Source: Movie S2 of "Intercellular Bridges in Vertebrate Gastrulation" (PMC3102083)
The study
The authors label the membranes of scattered cells in living zebrafish embryos and use confocal time-lapse imaging to study cell shape and thin intercellular bridges in the epiblast, the cell layer beneath the outer enveloping layer.

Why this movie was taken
It follows one example from mid-gastrula to the end of gastrulation. The embryo is wild-type (AB) and injected to express mDendra2, a membrane-targeted Dendra2 (Lyn lipid anchor), here in its green form. Labelling is mosaic, so unlabelled cells may lie in the dark areas. There is a single panel with no nuclear marker. Red arrowheads were added by the authors to mark an intercellular bridge; longer red arrows are also drawn at lower left, and the caption does not explain them separately. Grid spacing 25 µm. There are 17 frames; the printed clock runs from 0 to about 1 h 17 min, or roughly 5 min per frame if evenly spaced. The bar at lower right shows time, not signal intensity.

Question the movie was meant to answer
What happens to the marked intercellular bridge, and to the cells at its ends, over this part of gastrulation?

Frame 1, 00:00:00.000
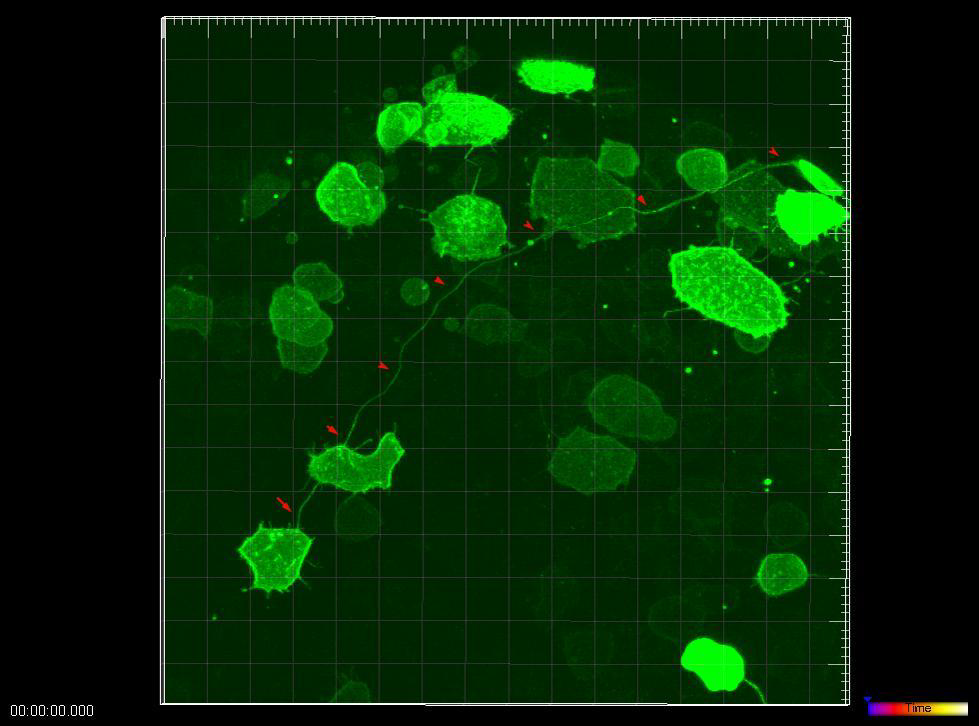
In this wild-type embryo, the epiblast is a crowded, moving sheet of deep cells beneath the enveloping layer. Epiblast cells crawl and exchange neighbours by extending actin-driven protrusions and remodelling cadherin contacts, while epiboly and convergence–extension reshape the tissue. Lyn-anchored mDendra2 coats the plasma membrane of only some cells, so a thin process stands out against unlabelled neighbours that probably fill the dark areas. The movie asks whether a membrane bridge survives as its end cells are carried along.

At the start, the bridge already spans several cell diameters, running roughly 300 µm from a crescent-shaped cell to a pair of strongly labelled cells on the far side of the field. It appears continuous and bends gently rather than running straight, so it probably threads between unseen cells and is not simply pulled taut. Where it crosses a broad, dim cell, overlap in depth could mimic contact. A second, short thread seems to link the crescent cell to a spiky neighbour, perhaps making a chain of three. Short filopodia on many cells show active surfaces, but these are far shorter than the bridge. Such bridges could persist after incomplete cytokinesis or grow out as protrusions; one frame cannot distinguish these, nor show whether cytoplasm is shared.

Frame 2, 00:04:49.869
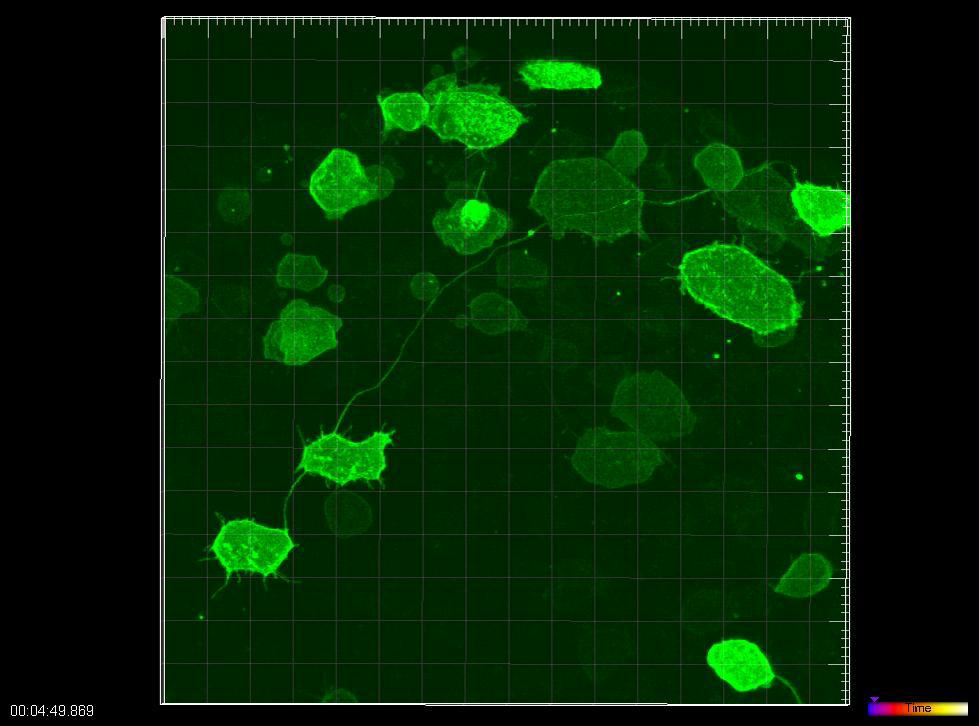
The bridge survives this first interval while epiblast cells shift around it. The crescent cell and its spiky neighbour move together away from the far end, by about 8 and 15 µm. Several labelled cells on the opposite side drift the other way, so the tissue is probably spreading along this axis, as expected if convergence and extension is under way here. The short link between the first two cells persists and lengthens from about 25 to 33 µm, supporting a real chain.

The crescent cell's notch becomes shallower and both cells bristle with filopodia, so their cortices are actively remodelling while the bridge stays anchored. At the far end, the slender labelled cell is no longer distinct. The bridge still crosses the broad dim cell, then arcs and kinks down to the remaining strongly labelled cell, so it is probably slack there rather than stretched. The slender cell may have left the field or the imaged depth, or now overlaps its neighbour, so which cell held the bridge is uncertain.

A round labelled cell beside the bridge shrinks abruptly to a compact bright core over a dim outline. It is probably condensing as a dying cell would, unless a dim cell beneath has simply been uncovered. The bridge next to it is unaffected.

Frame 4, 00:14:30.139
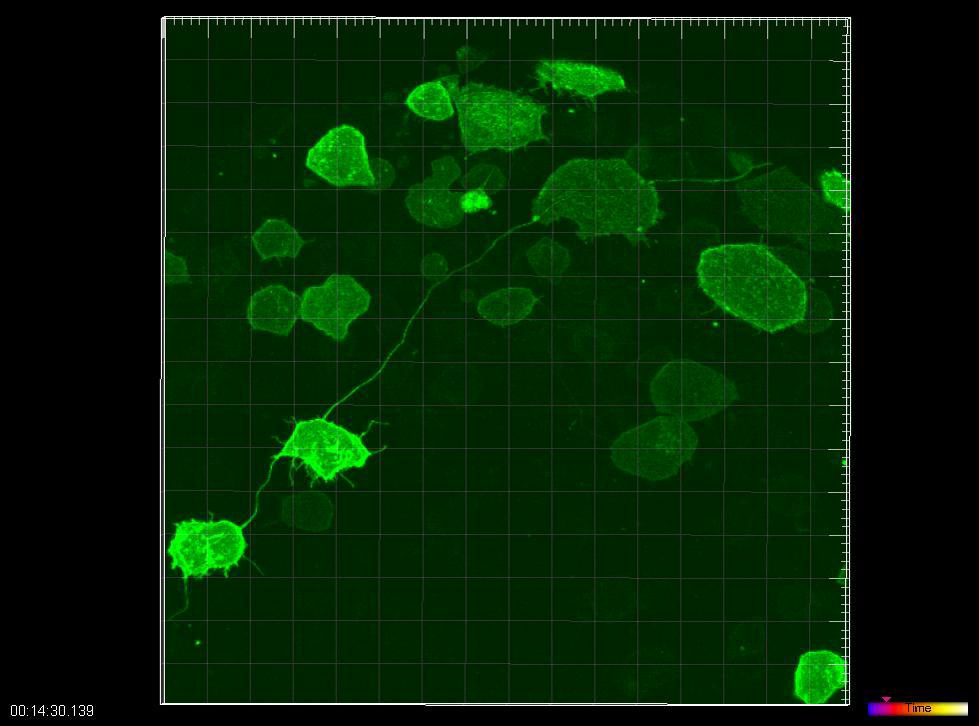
The bridge loses its far contact while its near part lengthens with the spreading tissue. The outer thread no longer arcs down to the strongly labelled cell: its tip stops over a dim cell, with no signal across a gap of about 30 µm, as that cell moves away toward the edge of the field. The thread has therefore probably let go of its original endpoint, although a last segment outside the imaged depth is possible. It can no longer be followed clearly across the broad dim cell either.

The near part does not snap. The crescent cell moves about 15 µm and its spiky partner about 25 µm, while the labelled cell at the opposite corner moves roughly 45 µm the other way. The link between the first two cells stretches from about 33 to nearly 50 µm without obvious thinning. The long bridge's bend beside the crescent cell also opens out, so slack is probably being taken up, perhaps with membrane fed in from the cell bodies.

The spiky cell rounds up, then becomes two-lobed with a bright membrane line between the lobes. This could be early cytokinesis, though surface folds or an overlapping cell would look similar.

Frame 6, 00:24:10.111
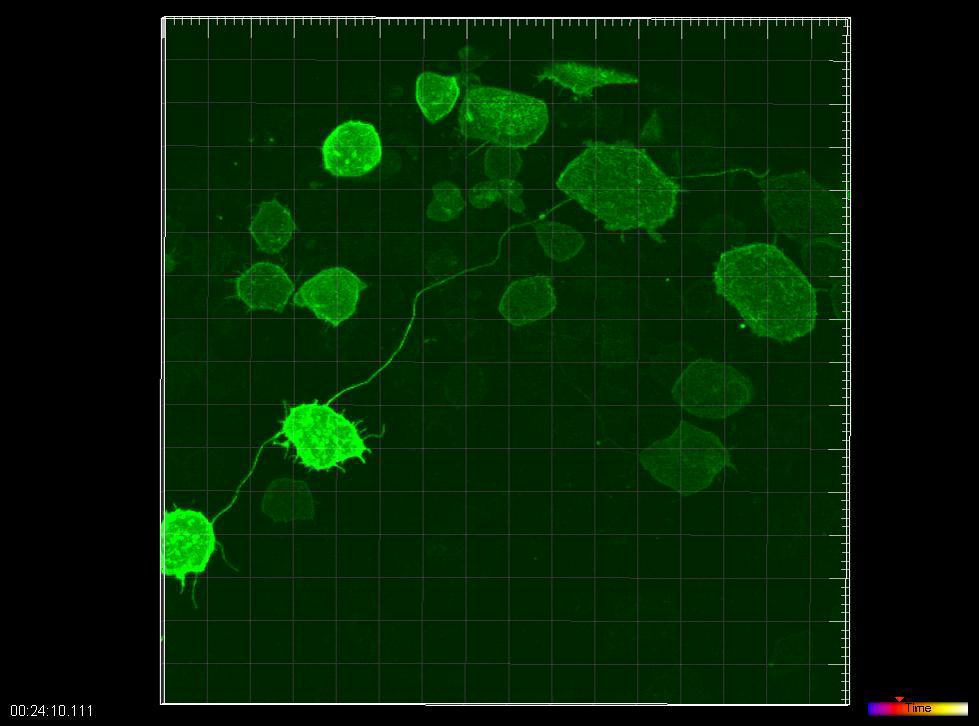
The bridge complex survives a third interval, but its parts respond differently. The link between the crescent cell and its spiky partner is drawn out from about 45 to over 60 µm as the partner slides partly out of the field, still without visible thinning. The long bridge keeps roughly its length between the crescent cell and a bright bead, yet becomes more sharply kinked. Unlabelled cells are probably pushing it sideways, so the earlier idea that its slack was being taken up does not hold here.

The broad dim cell moves about 12 µm away from the bead, uncovering more thread that still reaches its edge. The bridge could pass over or under that cell or attach to it. The bead could be a midbody remnant or a membrane swelling.

The spiky cell has lost its bright dividing line, weakening the case for cytokinesis, though the cell is clipped. The outer thread persists even though the strongly labelled cell has left, and now ends near a dim cell.

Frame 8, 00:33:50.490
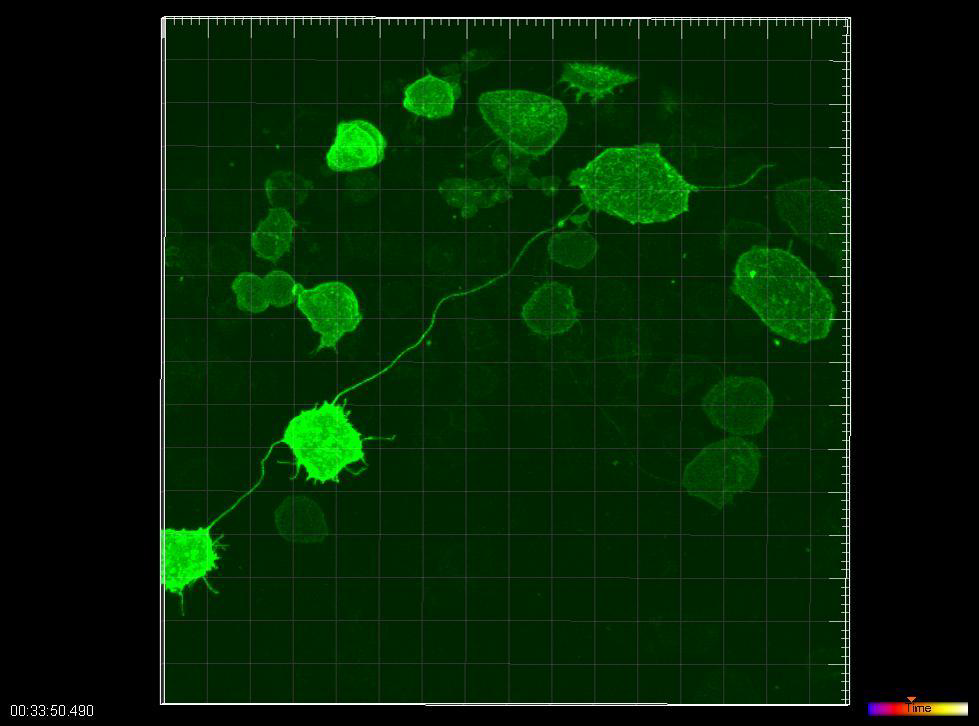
The bridge complex now mostly holds its reach while cells divide nearby. The link between the crescent cell and its partner stays close to 70 µm, so its rapid lengthening has paused; a new bend beside the crescent cell suggests that it is not simply taut. The long bridge's ends stay about 165 µm apart, but its sharp kinks soften, probably as unlabelled neighbours rearrange and stop pressing on it.

The broad dim cell and the bead drift roughly 10 µm together, though nearby cells move similarly, so this need not mean attachment. The outer thread emerges from that cell's tapered corner and no longer reaches the dim neighbour, weakening that cell as an endpoint; the thread could be the broad cell's own protrusion.

A labelled neighbour loses its filopodia, rounds up and becomes two equal round lobes, strongly suggesting cytokinesis. A brighter round cell may also be dividing. Division is therefore a plausible source of bridges here, but this bridge's origin remains unseen.

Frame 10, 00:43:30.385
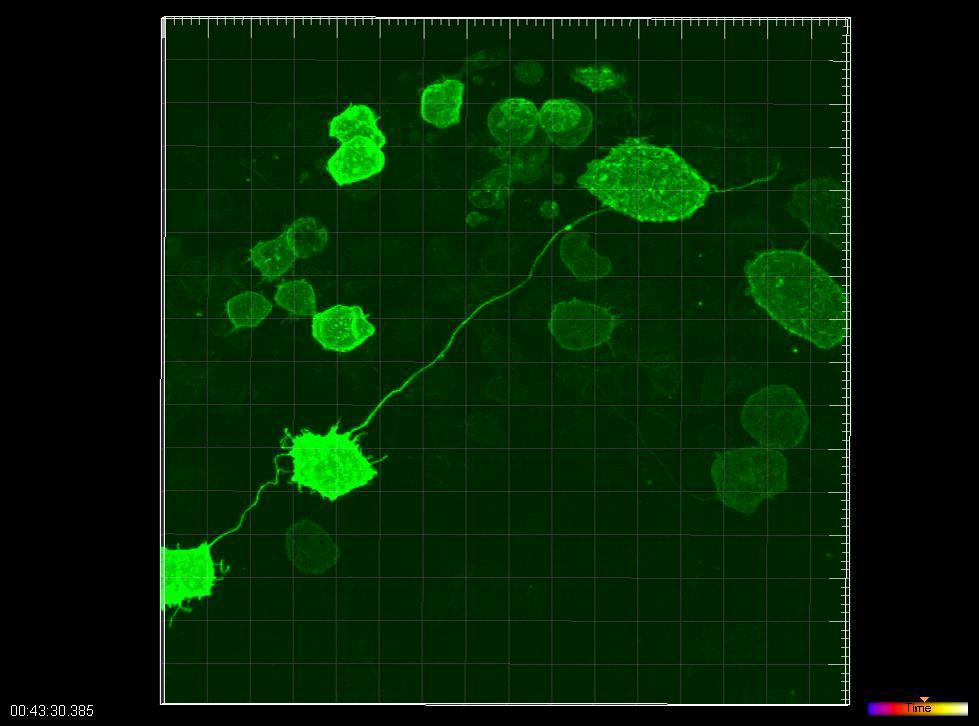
The two bridges of the chain now respond differently, so they are not simply being pulled as one taut cable. As the crescent cell moves about 13 µm farther from the bead, the long bridge spans slightly more and straightens, so it is probably spending slack. The shorter bridge stays near 70 µm end to end but becomes wavier, with a sharp bend at the crescent cell. Its membrane path has therefore probably lengthened, perhaps by local membrane supply, while unlabelled neighbours deform it.

The long bridge still reaches the broad cell. The outer thread's tip barely moves as that cell advances, so its exposed length shrinks; this fits either an anchored protrusion or a thread passing beneath the cell.

Another labelled cell rounds up, then splits into two lobes, supporting active division. The earlier daughters move from about 16 to 28 µm apart between centres, yet their facing edges taper to a narrow neck only a few micrometres long. They are therefore probably still joined by the remnant of cytokinesis, the kind of link that could be drawn into a longer bridge.

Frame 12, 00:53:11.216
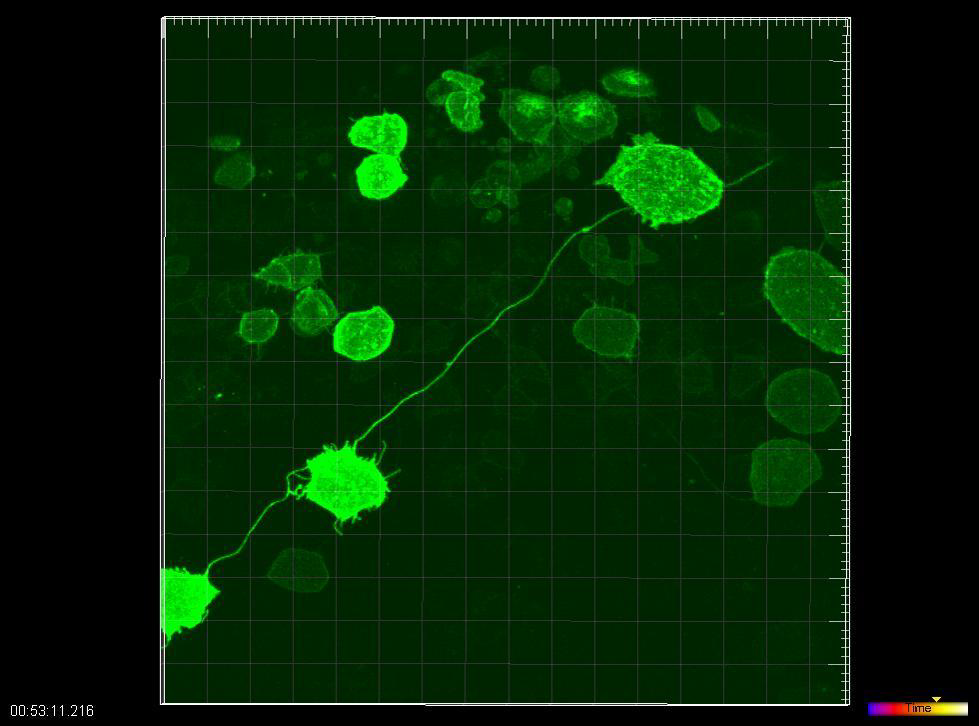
The long bridge accommodates another stretch, its straight-line span rising by about 8 µm to 180 µm as the crescent cell moves roughly 14 µm away from the bead. Its curves flatten without a visible gap, so it is probably still spending slack, not adding much membrane. A bright speck about 70 µm from the crescent cell lies against the thread but also appeared beside it earlier, so it is probably a separate particle, not cargo inside the bridge.

The shorter bridge remodels most at its base. Its outer stretch smooths, while the sharp bend beside the crescent cell becomes a loop or fork meeting the cell at two levels. The bridge has probably touched the cell's filopodia or adhered to its surface, although overlap in depth could mimic branching.

The outer thread straightens and shortens to about 30 µm beyond the broad cell, its tip again nearly still.

A second, much younger bridge is forming nearby. The daughters that split by 34 min are now about 33 µm apart between centres, and a faint thread spans the roughly 8 µm gap between them. Cytokinesis is therefore a directly observed route to a bridge here. The pair that split by 43 min stays side by side, with bright internal mDendra2, probably in Golgi or recycling membranes. The brightest pair also separates into two distinct cells, strengthening the case that it divided.

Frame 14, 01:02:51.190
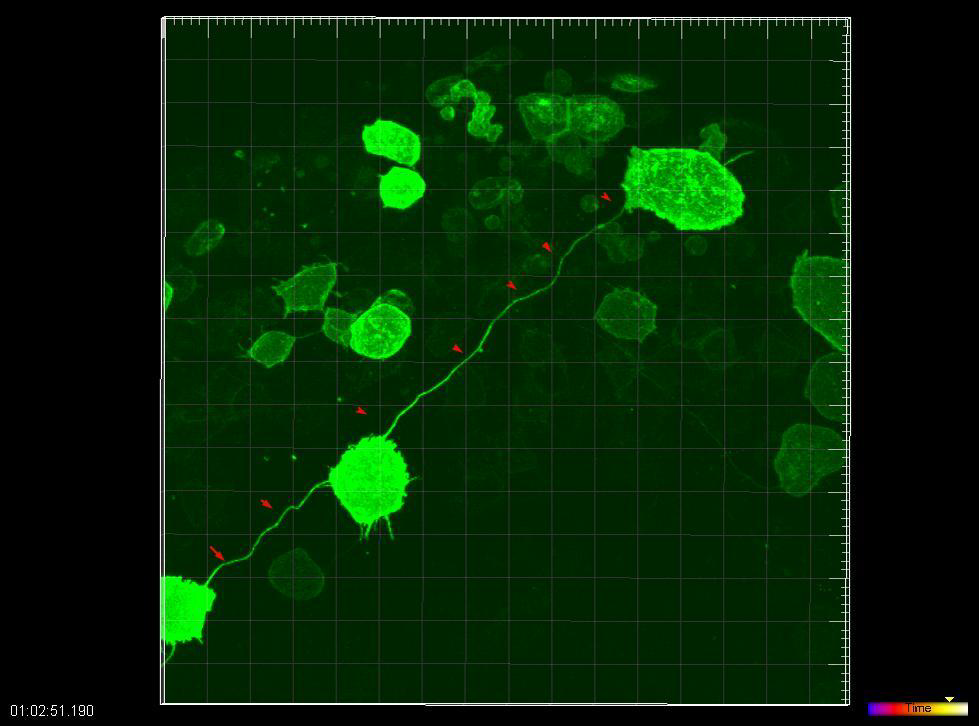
The motion now reverses: the crescent cell moves about 15 µm toward the broad cell, which advances only 11–13 µm, so the long bridge relaxes while the short one is pulled out. The long bridge's span to its bead falls by about 5–8 µm and it becomes wavier, as a flexible tether would. The short bridge gains roughly 15–20 µm without a visible break. Its loop resolves early into essentially one attachment, so the earlier fork was probably a transient contact or overlap.

The bridge between the earlier daughters is now unmistakable. A single fine thread spans about 16 µm, roughly twice its length ten minutes before, as the daughters move apart and regain pointed shapes. The link left by their division is being drawn out by cell movement, which makes the same origin plausible for the marked bridge.

The crescent cell loses most of its long filopodia and rounds up, leaving short surface projections. This could be mitotic rounding, but without a nuclear marker it may be only cortical contraction. The bridges stay attached throughout.

The outer thread's tip retreats toward the broad cell, leaving about 17 µm, so its tip is no longer anchored and it is probably being resorbed. The long bridge still meets the broad cell's edge, where the authors' arrowheads end, supporting that cell as its endpoint.

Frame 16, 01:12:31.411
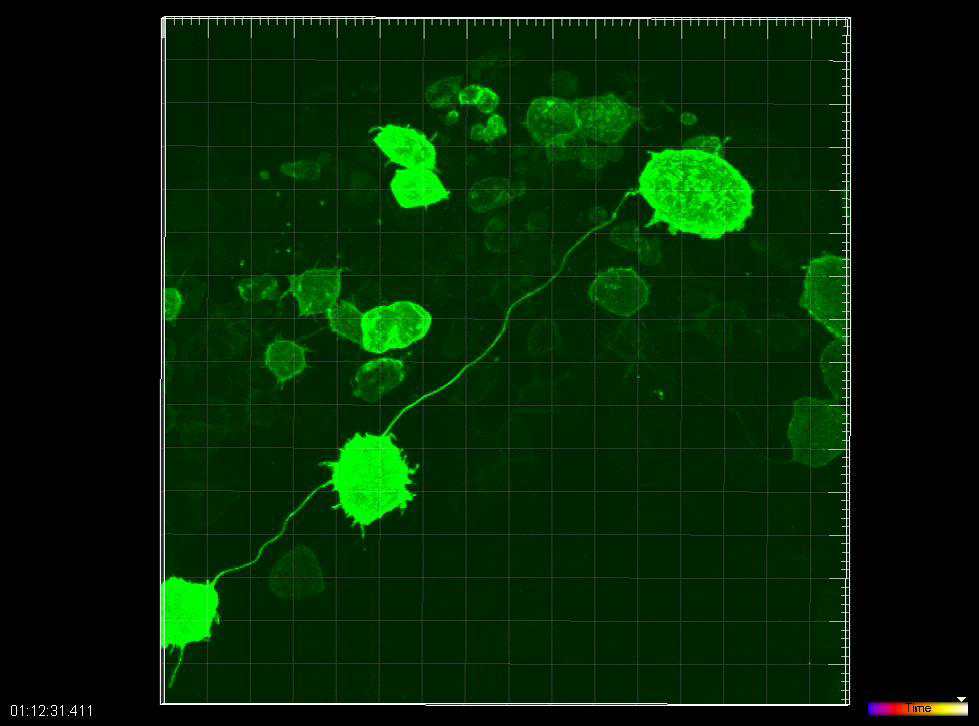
The long bridge keeps its hold as the broad cell moves about 7 µm away and the crescent cell barely shifts: it gains about 10 µm of span without a visible gap. The broad cell's near edge first pushes out a cone. The bridge meets the cone's flank about 5 µm from its tip, so the cone may be the cell's own protrusion and not membrane pulled out by the bridge. When the cone withdraws, the bridge runs straight into the bright stub that remains, which favours real attachment over overlap in depth. The junction is now kinked and beaded. The short bridge holds its reach and smooths.

The outer thread has shrunk to a curled stub under 10 µm long at the broad cell's surface, probably resorbed by that cell. The speck beside the long bridge now lies several micrometres away, so it is not part of it.

The daughters' thread lengthens to about 20 µm, still unbroken apart from its faintest stretch. The crescent cell stays round, with short projections and no furrow, so mitosis remains unproven. The bright daughter pair becomes angular and regrows filopodia, resuming protrusive activity. Another bright cell elongates and turns two-lobed, possibly in cytokinesis.

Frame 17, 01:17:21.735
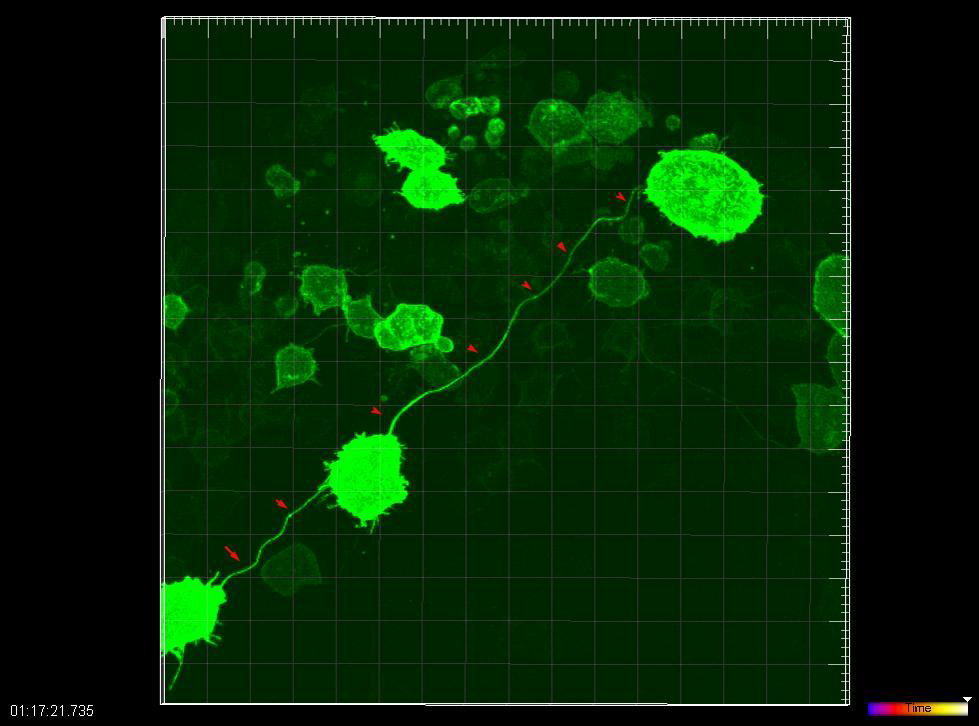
The bridge survives to the end of the movie and can still be followed to the broad cell. That cell moves about 5 µm farther away, yet the end-to-end span stays near 200 µm and the last 20–25 µm folds into two sharp bends. Such folding argues against strong tension; small cells lying beside the kink may be pressing on it. This folded end is about as bright as the middle of the bridge and shows no clear gap. Only the final few micrometres are fainter than the bright stub seen there before, so the attachment may be thinner, but nothing shows it breaking.

The short bridge shortens by perhaps 5 µm as the partner moves closer, again behaving as a flexible link. The partner sprouts filopodia, and the crescent cell becomes less round without a furrow, which favours cortical remodelling over mitosis.

The young bridge between the earlier daughters now spans almost 30 µm and curves, so cells that divided in this movie end it linked by a long thin thread. The bright daughters bristle with filopodia. The two-lobed cell turns angular with a small bud instead of resolving into equal daughters, weakening my suggestion of cytokinesis. The marked bridge's own origin and any cytoplasmic exchange remain unseen.

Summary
Epiblast cells move, change shape and divide while thin membrane bridges keep some of them linked at a distance. At 00:00 one thread ran about 300 µm from the crescent cell, across the broad cell, to strongly labelled cells. Between 5 and 10 min its far end apparently let go. The outer part then shortened to a stub at the broad cell by 72 min, so it was probably resorbed there. The persistent chain runs partner cell–crescent cell–broad cell.

The short bridge lengthened from about 25 µm to nearly 70 µm by 34 min and to 90–95 µm after 63 min. The crescent–broad span grew from about 175 µm at 14 min to 200 µm by the end. From 14 to 63 min the path from the crescent cell to the bead stayed within about 175–180 µm while bends came and went, so the long bridge mainly took up and released slack; the short one must have gained membrane.

Neighbouring cells rounded and split between 34 and 53 min. One daughter pair stayed joined, first by a neck at 43 min, then by a thread that lengthened from about 8 µm at 53 min to nearly 30 µm at 77 min.

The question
The marked bridge persists for 77 minutes, lengthens, and bends as its end cells are carried along, but loses its original outermost contact. Its attachment to the crescent cell is clear throughout, as that cell changes from crescent to spiky to round to angular without visibly dividing. The partner cell stays linked too, though it is clipped by the field edge from 24 min. The broad cell rounds up and moves away; the bridge runs into a stub on its surface at 72 min and still reaches its margin, sharply folded, at 77 min. The marked bridge's origin, cytoplasmic continuity and final fate are not shown. The younger bridge shows that division can make one here. A review of this study reports that such bridges first appear between dividing cells at the blastula stage, persist through gastrulation and reach 350 µm (PMC6997949).

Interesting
1. All three chain cells brighten strongly, the broad cell most, while several other cells stay dim or fade. The bright cells nearby that divide or round up also brighten, with no visible bridge to the chain, so membrane sharing is not needed to explain it; rising expression or a change in depth could. I am confident of the brightening, not its cause. The same review reports photoconverted membrane Dendra moving along such bridges toward the other cell (PMC6997949). Photoconverting the crescent cell and measuring the broad cell, with a second membrane marker for reference, would test transfer in this chain.

2. Other long threads may exist. A faint one about 100 µm long reaches a dim cell across the field at 43–77 min, and the partner cell trails a process out of view. Bridges may be common and form longer chains. I am moderately sure. Wider, deeper imaging with nuclear labels, started before the preceding division, would test whether the long ones begin as the daughters' thread did.

3. Two labelled cells probably die. One beside the bridge shrinks to a bright core by 5 min and becomes a cluster of faint bodies by 24 min. Another, near the dividing cells, crumples from 48 min, becomes a string of round bodies by 63 min and separates into pieces by 77 min. I am fairly sure that they fragment, not that this is apoptosis. A live caspase reporter with a nuclear marker would test it.

